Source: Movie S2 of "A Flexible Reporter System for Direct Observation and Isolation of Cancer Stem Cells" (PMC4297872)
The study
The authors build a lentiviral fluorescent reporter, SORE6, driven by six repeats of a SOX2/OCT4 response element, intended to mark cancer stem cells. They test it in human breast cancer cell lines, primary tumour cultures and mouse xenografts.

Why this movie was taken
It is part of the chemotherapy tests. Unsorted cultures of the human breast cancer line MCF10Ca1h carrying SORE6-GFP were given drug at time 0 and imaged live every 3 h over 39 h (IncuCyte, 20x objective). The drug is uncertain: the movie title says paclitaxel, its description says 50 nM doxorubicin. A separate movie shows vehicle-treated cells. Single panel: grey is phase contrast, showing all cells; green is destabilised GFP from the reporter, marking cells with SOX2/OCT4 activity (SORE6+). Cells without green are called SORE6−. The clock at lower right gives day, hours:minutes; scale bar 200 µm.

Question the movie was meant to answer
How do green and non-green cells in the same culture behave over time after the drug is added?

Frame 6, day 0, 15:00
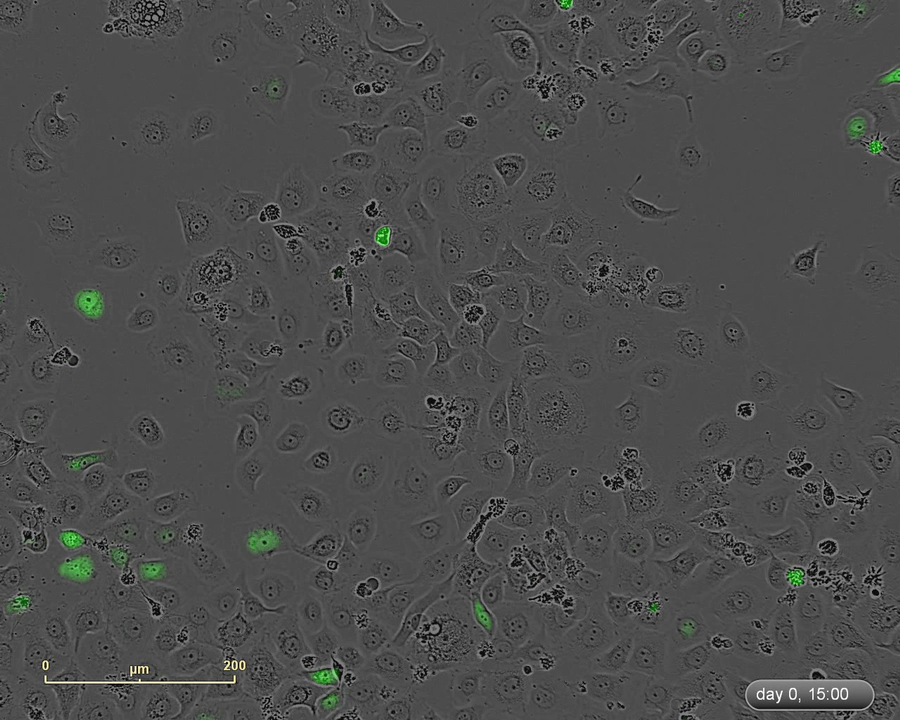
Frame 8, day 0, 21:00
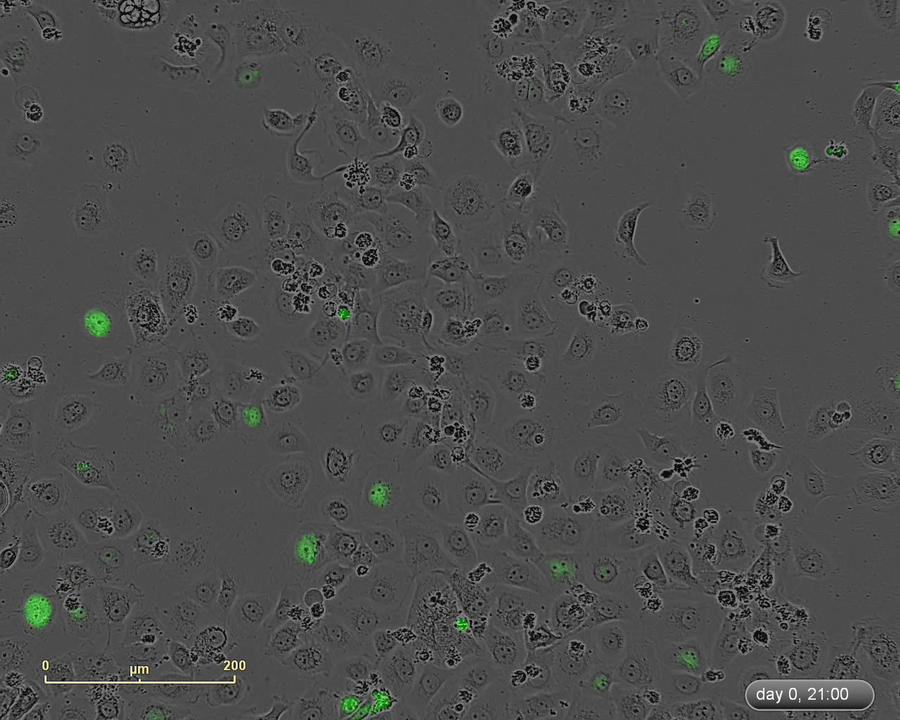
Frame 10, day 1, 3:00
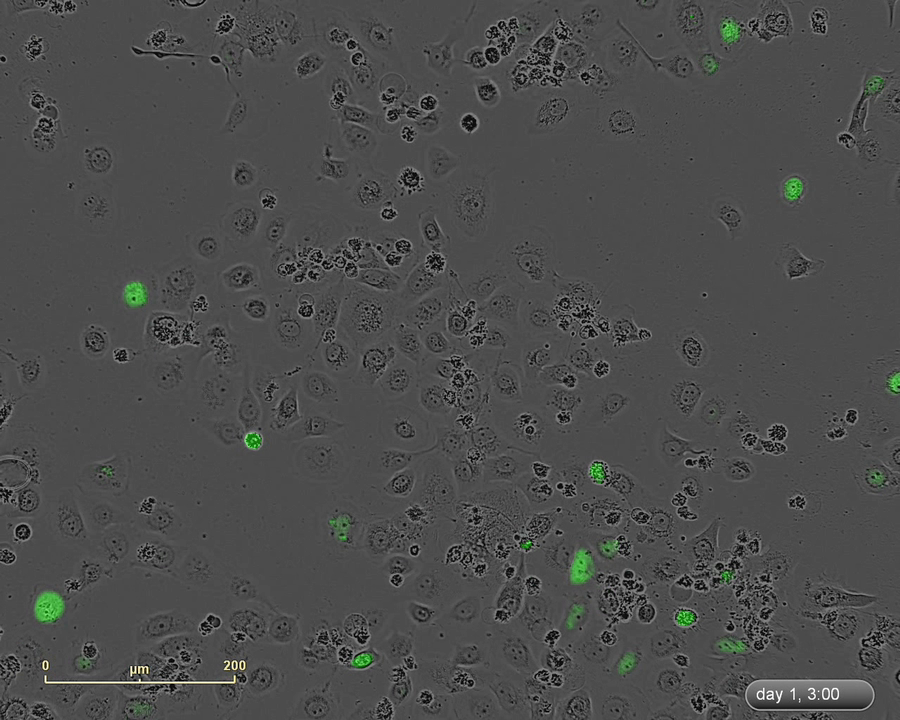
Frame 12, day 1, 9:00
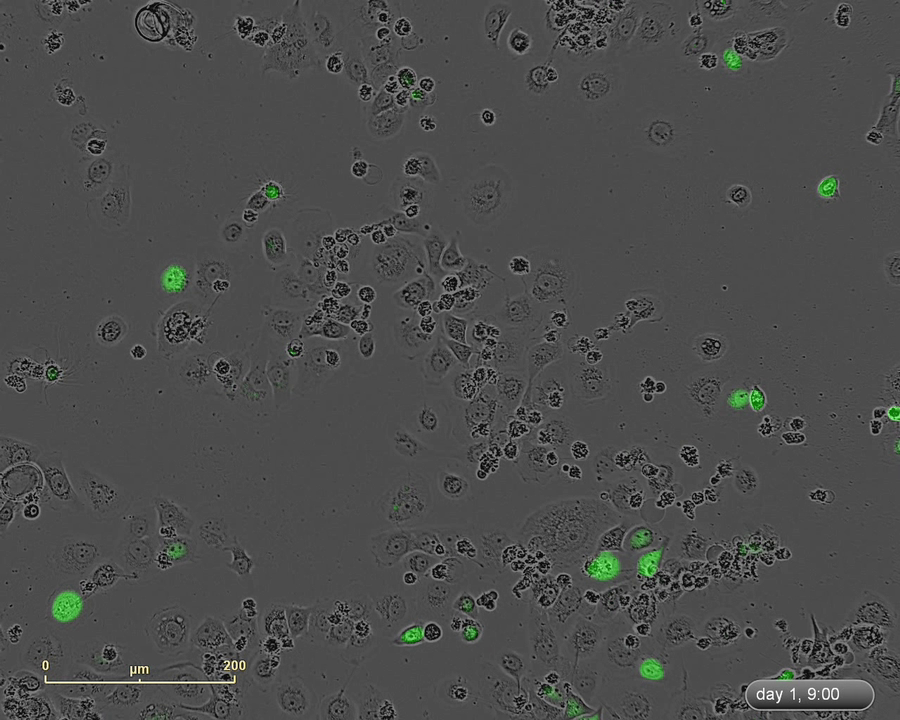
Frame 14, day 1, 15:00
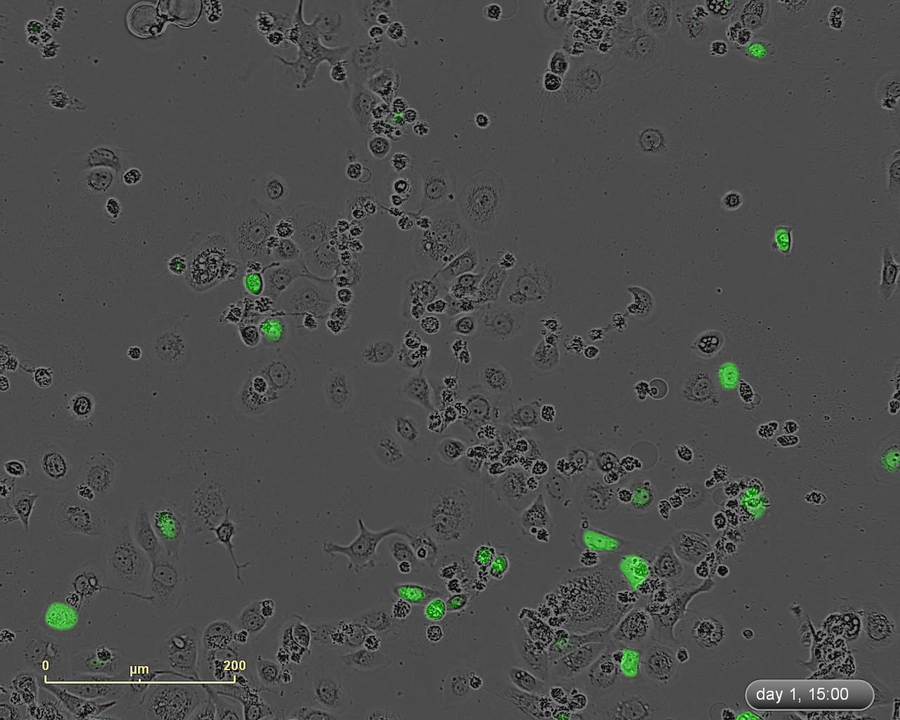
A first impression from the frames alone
A dim SORE6 cell stays joined to a dead remnant for hours, then brightens as the remnant comes to lie inside its outline. Seen: from about 21 h a faint cell in this patch lies against a granular remnant. At 30-33 h the remnant is still at its edge, and at 36 h it appears within the cell outline. At 39 h the cell is much brighter, still spread, and no separate remnant is obvious. A bright lower-central cell likewise carries a granular body from 30 h. Inference: tumour cells that take up dead neighbours might raise SOX2/OCT4 activity, so feeding on corpses and reporter gain could be linked. Established: tumour cells can engulf dead cells, and a destabilised GFP rises when its promoter becomes more active. Competing readings are GFP or autofluorescence borrowed from the corpse, or two unrelated events. The cell's identity across 3 h gaps is probable, not certain.

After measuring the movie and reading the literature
Corpse contact and brightening: link not shown
One drug-treated breast cancer cell with a dead neighbour stuck to it did turn greener, but its rise began before the remains overlapped its green body more, another such cell faded, and some cells without attached remains brightened too, so a link is neither shown nor fully excluded.

The decisive test, whether the cell swallowed the remnant, cannot be run: there are no optical sections and frames are 3 h apart. What follows concerns timing and association only.

After drug, the culture fills with dead cells and granular remains lie against many survivors. The first reader's cell is real and probably one cell. A remnant touches it from 18 h; its green fades to almost nothing at 27 h, then climbs about nine-fold from 30 to 39 h. The remnant does come to overlap its green body more: about a fifth of remnant-textured pixels at 30-33 h, 0.4 at 36 h and about 0.6 at 39 h. But green had already risen 4.6-fold by 33 h, before overlap increased. At 36 h the new inner body is a refractile vacuole, and granular material is still visible at 39 h. The second named cell also rose, seven-fold, before a remnant appeared on it. That is 2 of 2 named cells rising first, although the faint true cell edge leaves earlier overlap with cytoplasm possible.

Is contact linked to brightening at all? Another cell holds a remnant from 18 to 39 h and fades, and 5 of 14 cells without contact also show a doubling step. Yet the per-cell count leans the other way: 4 of 5 contact cells have such a step, one of them the fading cell bouncing off the display floor. Per-cell means do not differ significantly (p=0.26). By transition the counts are 5 of 14 and 8 of 20 (p=0.87); leaving out the fading cell, which I added by hand, gives 4 of 8 and 8 of 20 (p=0.20). An automated score favoured contact at two of five cut-offs, on three or four cases. These numbers neither show a link nor exclude one.

Vehicle brightening is no longer used as support, since few checked links were clean. Borrowed corpse fluorescence is unlikely at 30-33 h, when the adjacent remnant is mostly dark, but untestable later. Slower GFP degradation remains open.

Figures 2 and 4 and the supplements, as far as read, show nothing of this event. The nearest paper opened reports that a SOX2 reporter switches on in ordinary breast cancer cultures; engulfment by treated breast cancer cells and stemness signals from dying cells are also known. The simplest reading is two common events coinciding in one cell; the feeding hypothesis is not supported by this movie.

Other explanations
(a) Corpse contact or uptake raises the reporter: about 10%. For: overlap rises late; 4 of 5 contact cells double at some step; a vacuole appears at 36 h. Against: 2 of 2 named cells start to rise before more overlap; one long-contact cell fades; no test with an adequate sample separates the groups.
(b) Drug stress or slower degradation of the destabilised GFP: about 15%. For: total overlay green rises from 233,889 (12 h) to 559,108 (30 h; these totals include fixed yellow scale-bar signal), and proteasome block raises the SORE6+ fraction in the paper. Not separable here.
(c) GFP or autofluorescence borrowed from the corpse: about 5%. Against: at 30-33 h the adjacent remnant is mostly dark and green fills the living cell body. At 36-39 h they overlap, so those times cannot test it, and some other remnants in the movie are green.
(d) Identity swap across 3 h gaps: about 10% for the 36-39 h link, overlapping the other explanations; the rise from 30 to 36 h does not depend on it.
(e) Focus or exposure change: unlikely; other cells rise at 27 h when the focal cell is dimmest.

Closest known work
Nearest: PMC4220105 (opened). A SOX2-enhancer GFP reporter in breast cancer lines is dynamic; sorted GFP-low cells regain GFP in ordinary culture. Same: reporter gain. Differs: other reporter, population level, no corpses, no drug shown in passages read. Left as new here: only a single-cell example in a drug-treated SORE6 culture.
PMC9632905 (opened): doxorubicin-treated senescent breast cancer cells engulf neighbours, days 3-8; efferocytosis of dead cells noted as seen before. No SOX2/OCT4 reporter in passages read.
PMC10669708 (opened): vacuoles persist in senescent engulfing MCF7 cells; loosely like the 36 h vacuole.
PMC6763460 (opened): irradiated dying pancreatic cancer cells raise OCT4/SOX2 and CD133 in neighbours through released HMGB1 over 7 days; paracrine.
PMC10561721 (abstract only): breast cancer cells engulfing stromal cells gain metastatic ability.
PMC6769476 (abstract only): SORE6 marks chemoresistant prostate cancer cells.

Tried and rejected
Automated contact score: favoured contact at two of five cut-offs with n=3-4, lost bright cells to its filter. Eye scoring: limited and not fully blind. Per-cell analysis: 5 vs 14 cells, p=0.26, leaning towards contact. Vehicle brightening as support (44% of 140 dim links doubled): withdrawn, because most of 12 checked links were not clean single-cell rises. Drug versus vehicle rates (67% of 27 vs 44% of 140) not used for the same reason. My first wording, that the remnant was outside the cell until 36 h, is withdrawn: it was mostly outside the green body, and the true cell edge is unresolved. Searches for engulfment raising SOX2/OCT4 gave no direct report in titles and openings returned.

